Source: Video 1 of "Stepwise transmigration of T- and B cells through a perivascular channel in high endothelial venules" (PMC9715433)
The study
The authors use intravital confocal microscopy in anaesthetised mice to follow lymphocytes in and around high endothelial venules (HEVs), the vessels through which blood lymphocytes enter lymph nodes. The HEV wall has endothelial cells and an outer sheath of fibroblastic reticular cells.

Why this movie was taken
It is part of the basic description of T cells at an HEV in the surgically exposed popliteal lymph node. GFP-expressing T cells (green) were injected intravenously into an actin-DsRed mouse, whose HEV endothelial cells are much brighter than surrounding cells (called red in the caption, shown magenta here). Alexa Fluor 647 anti-ER-TR7, injected into the footpad 12 h before, marks the reticular cell sheath (blue; its label is printed in cyan). Single 3D-rendered view; by the general methods, stacks of 22 planes, 2 µm apart, were taken every minute. The printed clock runs from 0 to 144 min. Scale bar 15 µm.

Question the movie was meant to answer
Where are the T cells relative to the endothelium and the ER-TR7-labelled sheath, and how do their positions, shapes and movements change over time?

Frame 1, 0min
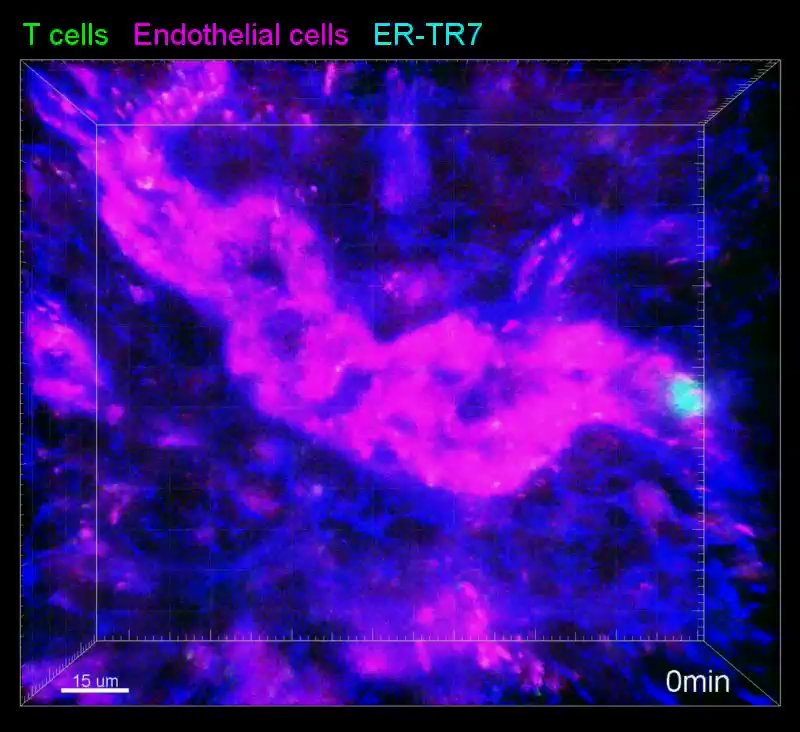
A high endothelial venule (HEV) is a gateway for blood lymphocytes into the lymph node. Known from other work, T cells tether and roll through L-selectin, are activated by CCR7 ligands such as CCL21, arrest through LFA-1, and crawl before squeezing between or through the plump endothelial cells. They must then cross the basement membrane and reticular cell sheath to reach the parenchyma, where they migrate along the reticular network. The movie can show where T cells pause, deform or change course at these two barriers.

Here the DsRed-bright endothelium forms a thick, winding, branched vessel. ER-TR7 borders it and extends outward as a mesh of reticular fibres, along with smaller vessel segments. Rounded, DsRed-poor pockets about a lymphocyte wide interrupt the endothelium; they may be dimmer host lymphocytes or parts of the lumen.

Recruitment of the transferred cells is sparse: only one GFP-positive T cell is evident, at the vessel's tapering end. It is compact, roughly 8 µm across, with no obvious trailing extension, consistent with an arrested or slow cell. Its GFP overlaps ER-TR7 signal, but in this projection that cannot distinguish lumen, wall and sheath, and one time point cannot show whether it is moving.

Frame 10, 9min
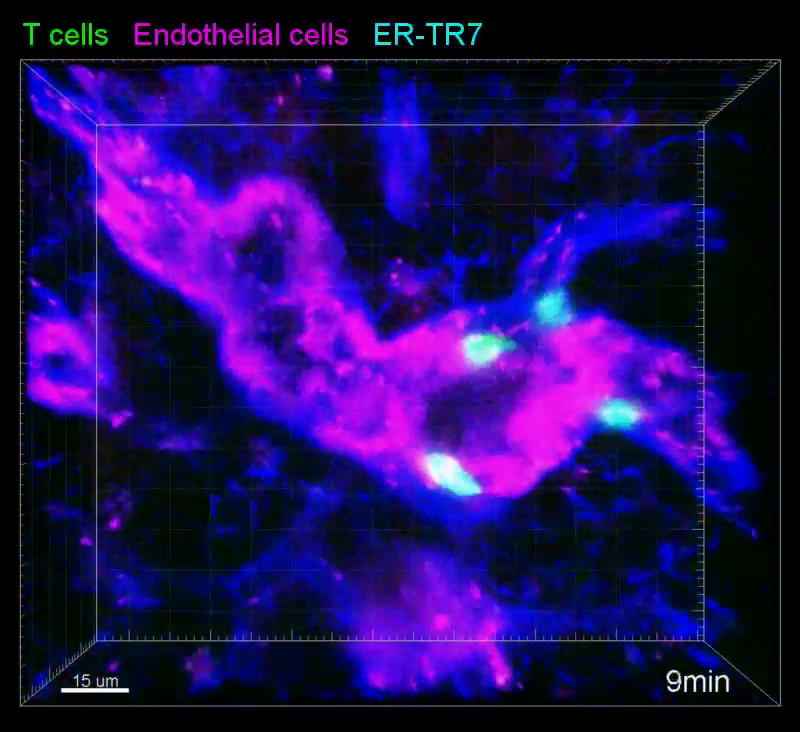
T cells are now crawling along and probably through the HEV wall, with four GFP-positive cells visible instead of one. The first was not arrested, as I suggested: it drifts along the tapering end, then from 6 to 8 min stretches to about 13 µm and advances roughly 6 µm/min along the ER-TR7 border toward the thick vessel body. That speed fits active crawling, not transport by blood.

A second cell appears over the endothelium at 2 min. By 4 min a GFP-positive tip projects toward the sheath, and by 6 min there are two cells. The outer one then moves beyond the DsRed-bright endothelium to ER-TR7-rich tissue by the small branch. This suggests exit through the endothelium, perhaps with a follower at the same site, although overlapping cells could look alike.

A fourth cell appears by 8 min and elongates along the opposite wall at the endothelium–sheath boundary, probably guided by the sheath. The darkening vessel interior may reflect a focus shift, so it does not establish endothelial change.

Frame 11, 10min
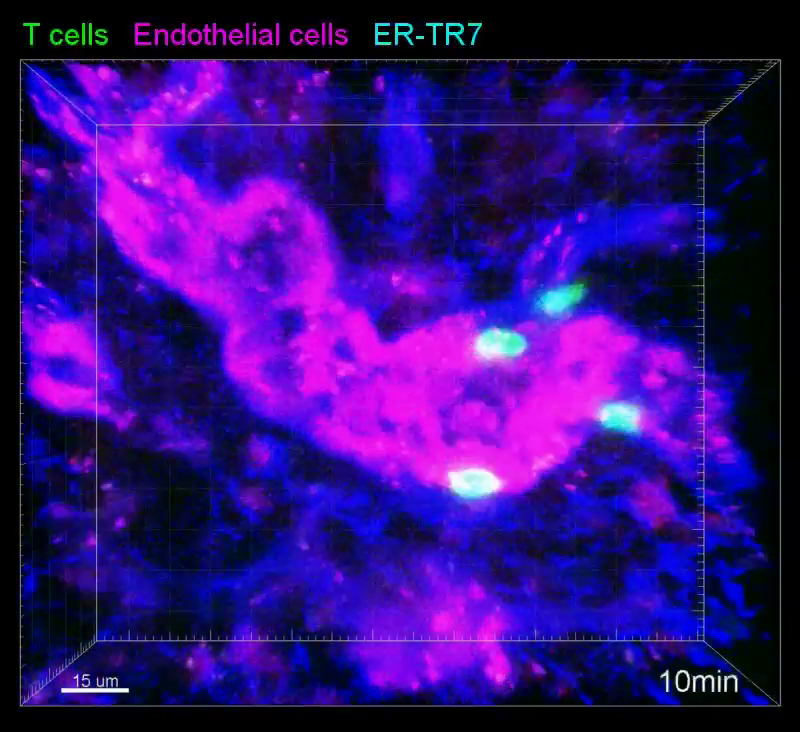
The T cells are moving out of step, as expected if each crawls under its own power and meets its own local resistance. At the lower wall, the elongated cell advances about 5 µm in this minute and turns from oblique to parallel with the endothelium–ER-TR7 border. It is probably following the wall rather than crossing the sheath. The first cell, by contrast, barely moves and stays compact where the tapering end meets the thick body, so its earlier run has paused.

The upper cell on the endothelium moves about 3 µm toward the site the outer cell left. Its body fills the space where its tip pointed, suggesting protrusion followed by actomyosin contraction. The outer cell re-elongates toward the small branch, its tip showing less ER-TR7 overlap, though depth is unresolved in this view.

DsRed returns across the vessel interior as background ER-TR7 also changes, supporting a focus shift rather than endothelial remodelling.

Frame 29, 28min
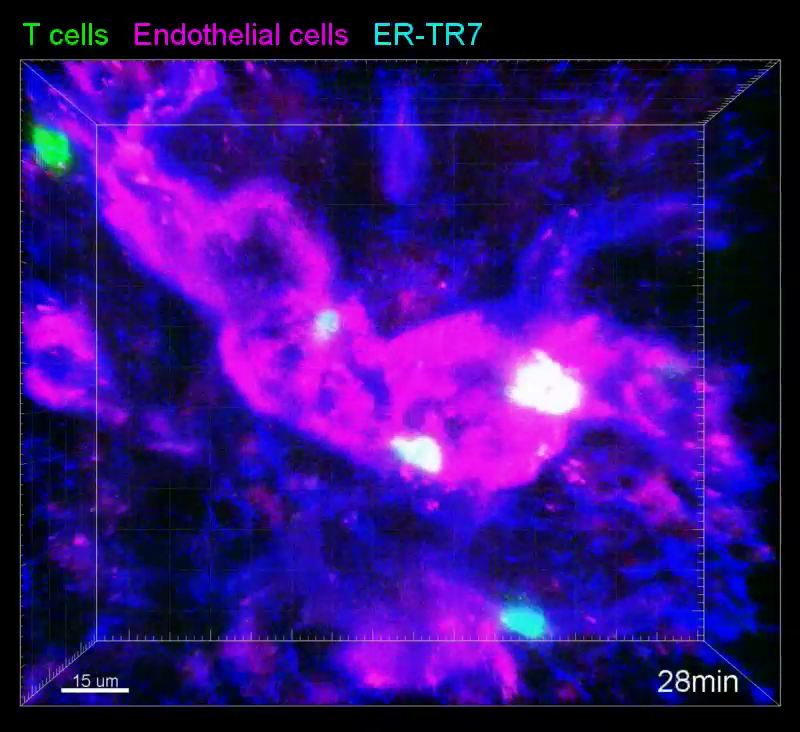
T cells are now completing the journey from HEV to parenchyma, some within a few minutes of engaging the wall. The clearest case is in the upstream limb (a label only; flow direction is not shown): a cell inside the vessel at 16 min stretches along the endothelial edge at 19, takes a two-lobed form at 22 (squeezing through, or two cells), then moves beyond the wall by 25, trailing edge last. Its ER-TR7 overlap disappears as it leaves, consistent with clearing the sheath. The earlier outer cell probably did likewise beside the small branch by 13 min, then faded from view. The lower cell follows the wall until 19 min, then crosses: it has lost most DsRed overlap by 21 and lies several micrometres outside by 22, before fading in the parenchyma.

Other cells stay behind. One crawls about 24 µm across the endothelium between 19 and 28 min. In the thick body, GFP persists at one place from 15 min. The first cell shuttles out along the tapering end and back, then comes in beside it between 26 and 28 min, so the combined mass is more than 15 µm across, too large for one T cell. T cells therefore gather at a shared site, although none is seen leaving through it yet.

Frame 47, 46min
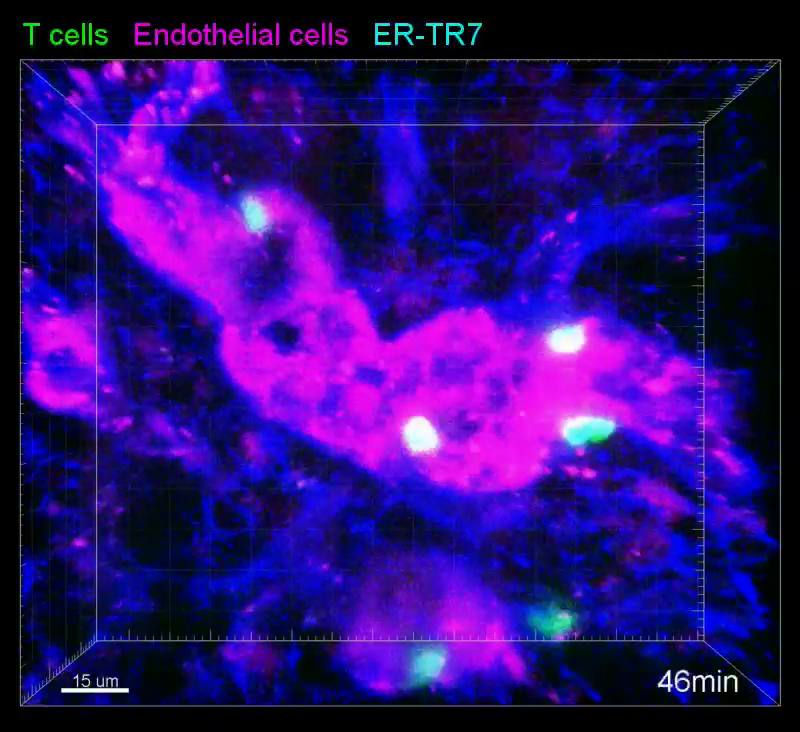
T cells are now breaking up their cluster, and one lingers at the endothelium–sheath boundary instead of clearing it quickly. The mass in the thick body resolves into separate cells by 31 min, confirming a gathering of several T cells. One reaches the vessel edge by 31 min and advances only about 9 µm in 15 min. Its outer end loses DsRed overlap by 37 min while its rear stays over endothelium; by 46 min it lies flattened along the ER-TR7 border. It has probably crossed the endothelium and is confined beneath the sheath, though depth remains uncertain. Between 34 and 37 min another cell from the cluster moves in right beside it and overlaps endothelium, so the same stretch of wall seems to admit cells in succession.

Motility itself is not limiting: the lower-wall cell patrols inward until 38 min and is back by 42, at about 4–6 µm/min. In the parenchyma, a cell runs roughly 20 µm in 3 min, pauses until 43 min, then reverses, resembling the stop-and-go search known for lymph node T cells.

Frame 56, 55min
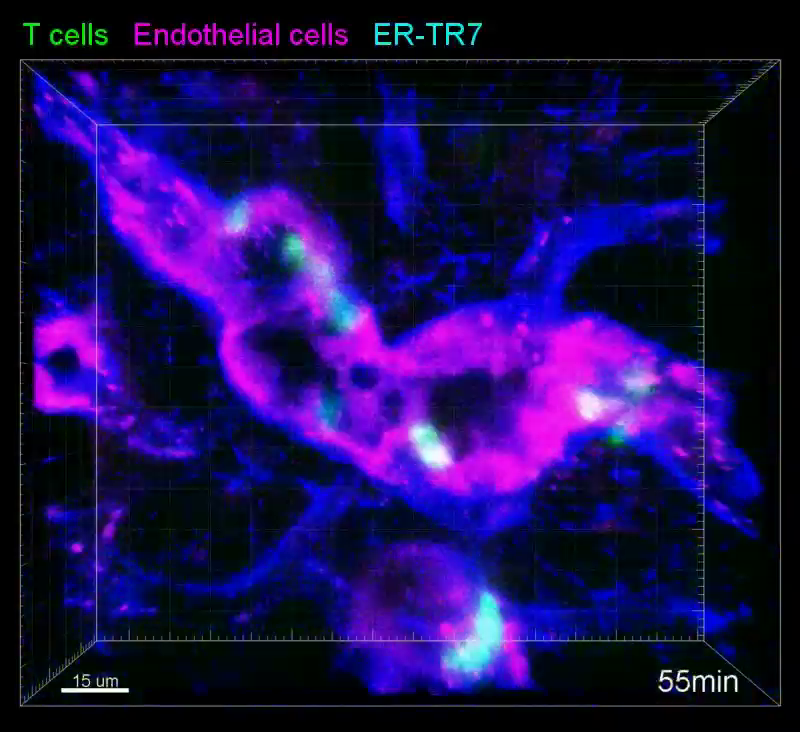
The lingering T cell now gets past the sheath: crossing is slow to start but quick once under way. Flattened at the border at 46 min, it bulges outward by 48, with its outer part free of most DsRed and ER-TR7 overlap. At 49 min it trails a thin process toward the wall, and by 50 it is compact outside. This fits a cell body squeezing through a small gap and then retracting its uropod. Yet by 52–54 min it returns and flattens against the border, so exit does not commit it to leaving the perivascular zone.

A second T cell crosses the endothelium toward this site, advancing roughly 12 µm between 50 and 52 min, but it stays over endothelium through 55, so it shows a shared approach and not yet a shared exit. Another in the thick body elongates but stays anchored. Upstream, where one dim cell had lingered since 46 min, others appear from 51 min and line the wall by 55, probably new arrivals, though the sudden opening of lumen-like spaces at 55 suggests a focus shift.

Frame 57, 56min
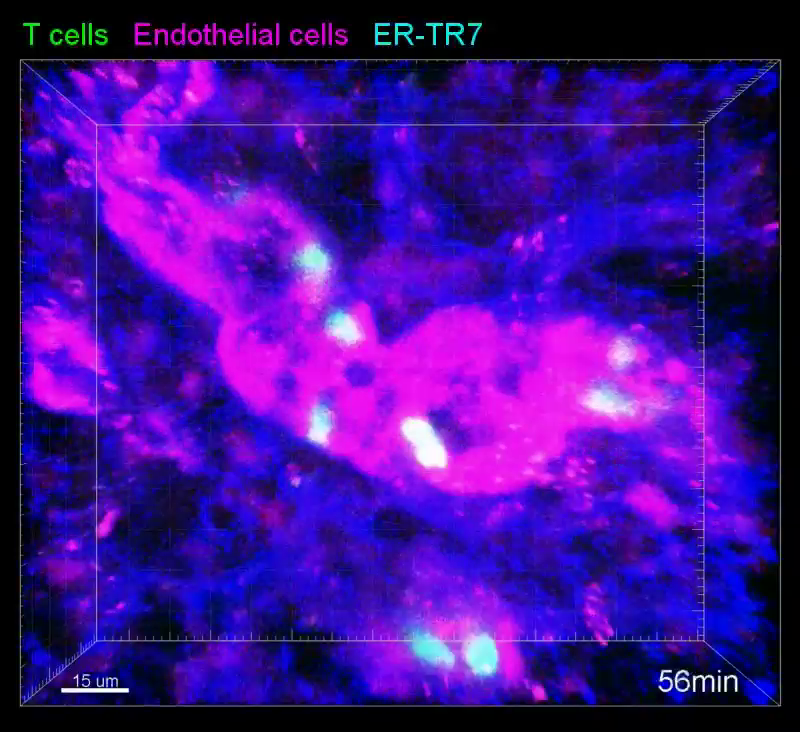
The T cells keep to the vessel wall this minute, shifting only a few micrometres, but one at the waist is now poised to leave. It was a dim patch over the inner side of the lower wall at 55 min; it is now brighter and elongated across the wall, with its outer end close to the ER-TR7 border. Upstream, the row lining the wall reads as two compact GFP-positive cells about 4–5 µm from their nearest earlier positions, consistent with slow crawling, though the smear between them at 55 min makes identities uncertain. The elongated cell in the thick body holds its place and shape, so it is probably still adherent or lodged in the endothelium.

At the tapering end, one cell lies elongated along the wall while its neighbour appears rounder and several micrometres away. The GFP patch just outside the endothelium there is no longer visible; it may have retracted, left the imaged depth or been masked. Beside the separate lower vessel, one large GFP mass resolves into two cells, suggesting neighbours separating.

The lumen-like spaces refill as ER-TR7 background rises everywhere, supporting a focus shift rather than vessel remodelling.

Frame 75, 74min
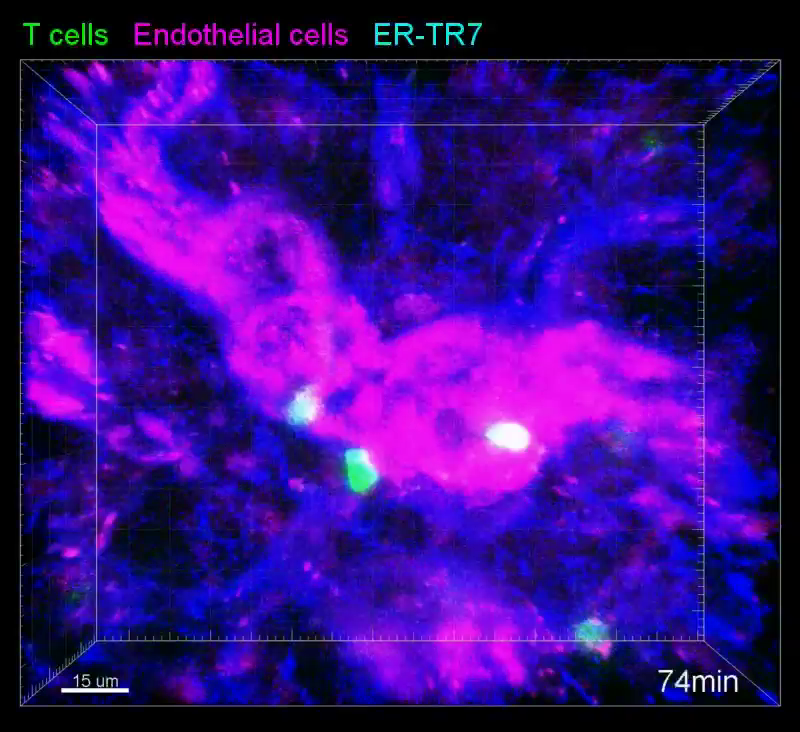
T cells leave on both sides of the HEV while others arrive from the lumen. At the waist, the cell spanning the lower wall at 56 min is outside by 57, then creeps along the outer border until it fades near 63. In the cleft between the upstream limb and the thick body, two cells overlap at 63, and at 64 one is separate outside; it then covers about 16 µm between 65 and 68 min.

The anchored cell in the thick body follows, repeating the slow-then-quick pattern. From 56 to 66 min it stays within a few micrometres, putting out short processes toward the wall at 62, probably probing for a gap. At 68 it is two-lobed across the endothelial edge, and by 71 it lies outside, free of most DsRed and ER-TR7 overlap. At 74 it is compact beside the wall, again a perivascular pause.

Meanwhile a cell appears on the inner wall near the tapering end at 67 and slides through DsRed-bright endothelium at about 5 µm/min. Another, round and DsRed-poor in the lumen-like space at 70, stretches to about 19 µm at 71 and overlaps endothelium by 73. That fits luminal arrival, crawling and entry, although the space opened with a focus shift.

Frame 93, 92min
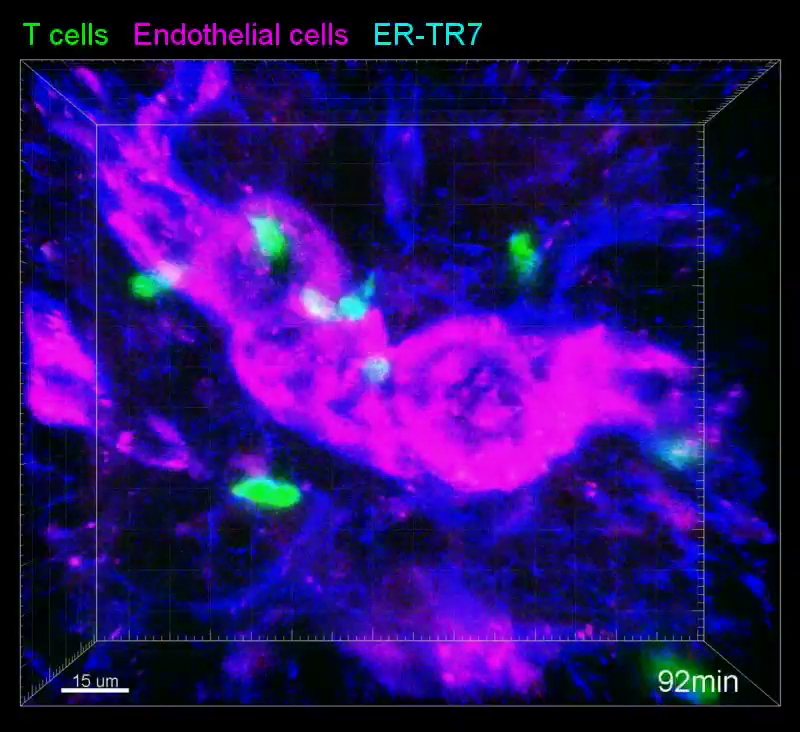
T cells are leaving the HEV at several places, and neighbours need not take the same one. At the waist, a cell in the endothelium at 74 min is outside by 75. Near the tapering end, one cell crawls along the thick body's lower wall from 78, draws beside a resident cell by 83, and is outside by 86, free of most DsRed overlap. The resident touches it from behind but does not follow: it shifts away at 87, straddles the opposite wall at 88 and is outside there by 89. Close contact at an exit therefore does not fix the follower's route.

Outside, the T cell that left the waist averages about 10 µm/min, faster than most wall-associated cells. It swings away until 84 min, then loops back toward the HEV by 92, mostly elongated. That fits random-walk search along reticular fibres rather than steady departure. The cell that left the lower wall earlier stays within several micrometres of it until it fades by 81.

Several cells gather at the vessel's waist from 80 min; at 92 one extends a thin process past the wall in the cleft. Upstream, GFP straddles the endothelial edge, suggesting a crossing in progress, or two overlapping cells.

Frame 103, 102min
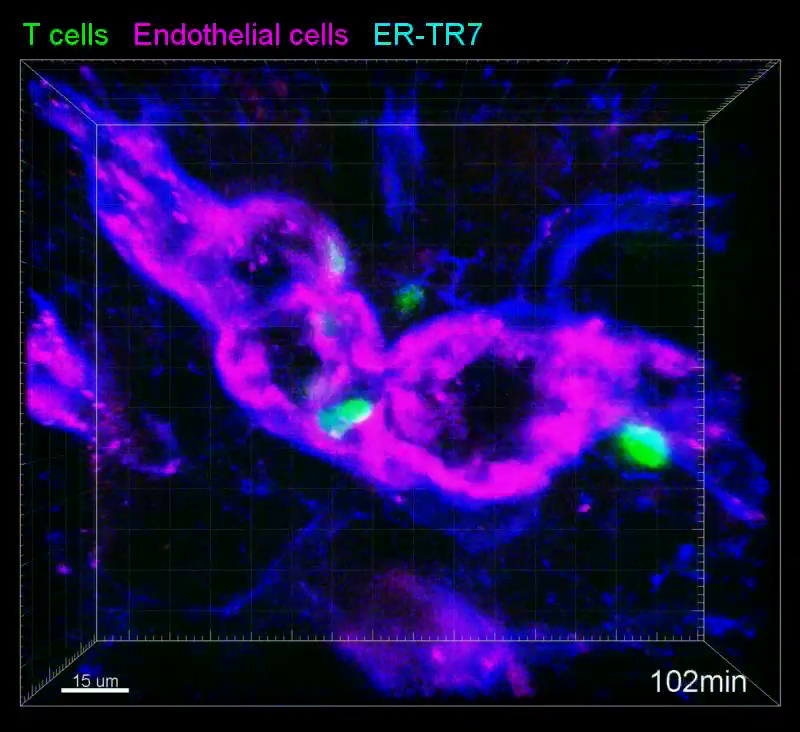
T cells are crossing the HEV wall in both directions. The clearest outward crossing is in the thick body. At 94–95 min a cell spans the DsRed-poor lumen-like space and the endothelium; from 97 to 99 it overlaps DsRed and moves little, then becomes two-lobed at 100 and straddles the edge at 101. By 102 it lies outside by the tapering end, still touching ER-TR7. Minutes within the endothelium followed by rapid emergence fit squeezing through a tight gap.

Two crossings suspected at 92 min are borne out. The upstream cell is outside by 93, and in the cleft at the waist the thin process is followed by a cell that is free by 97, as if the process led the body through.

Conversely, the looping parenchymal cell turns into the lower wall: it is outside at 95 min, half over endothelium at 96, wholly overlapping DsRed and ER-TR7 at 97, and nearer the lumen by 99. That graded sequence suggests re-entry through sheath and endothelium, although it could still lie above or below the wall. Other GFP-positive cells in the waist then obscure its fate.

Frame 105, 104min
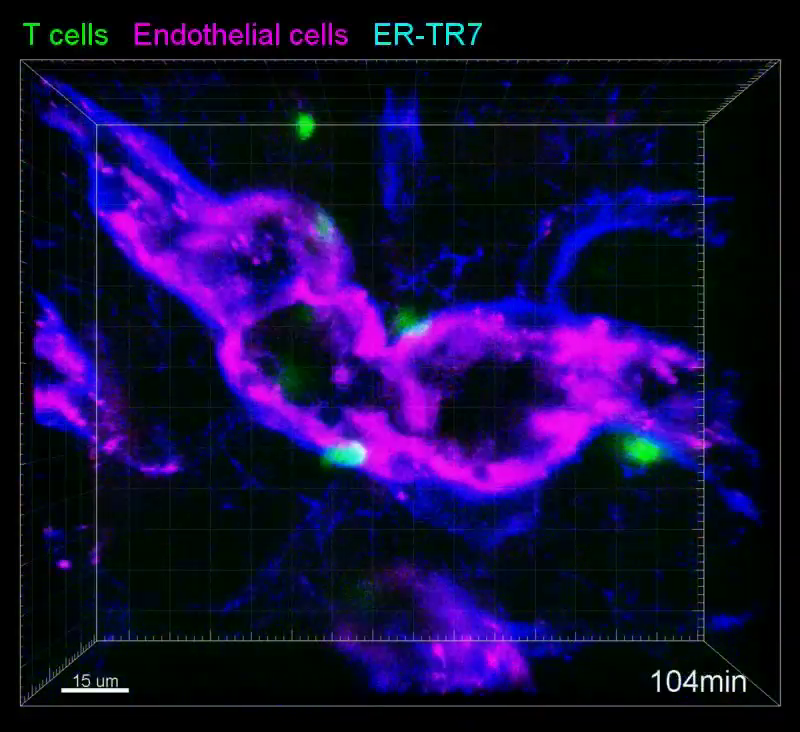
A T cell at the waist crosses the endothelium of the lower wall in about two minutes, then stops at the sheath. At 102 min it lies elongated on the inner side of the wall. At 103 it is a wedge with its broad part in the wall and a narrow tip still pointing inward, as expected if the body has squeezed through a gap and the uropod follows. By 104 it has moved about 8 µm outward and lies flat along the ER-TR7 border, with only its outer end poking past. The endothelium was probably the quick step here and the sheath the next checkpoint. Its earlier positions lead back to cells in the cleft wall rather than to the cell that seemed to re-enter at 97 min, though they passed close together.

In the cleft on the opposite side, an outside cell moves back about 5 µm and abuts the sheath, with an elongated GFP patch now on the wall. It is probably spreading there, though a second cell may be emerging. The cell by the tapering end stays perivascular. Faint GFP in the lumen-like space could be a luminal or a deeper cell.

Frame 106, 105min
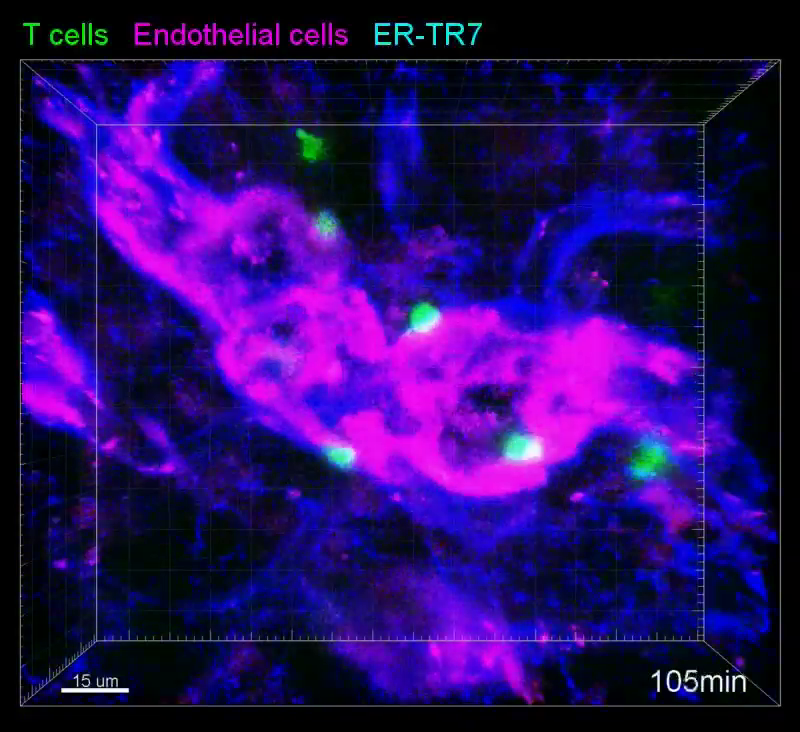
A T cell now sits against the luminal side of the thick body's lower wall, one part over the lumen-like space and the other overlapping DsRed. No GFP was there a minute ago. It may have arrested from the blood and begun to engage the endothelium, but DsRed and ER-TR7 rise everywhere in the same minute, so a focus shift could equally have brought a resident cell into view.

The waist T cell has not followed its quick endothelial step with a quick exit. It shortens from about 10 to 6 µm and stays at the ER-TR7 border, its protruding outer end withdrawn, which supports the sheath as a separate checkpoint.

In the cleft, the GFP patches resolve into one compact cell about 3 µm along the wall, with a thin tail on the endothelium. This favours a single cell dragging an adherent uropod over a second one emerging. Above the vessel, a parenchymal T cell moves about 4–5 µm toward the HEV, a pointed process trailing.

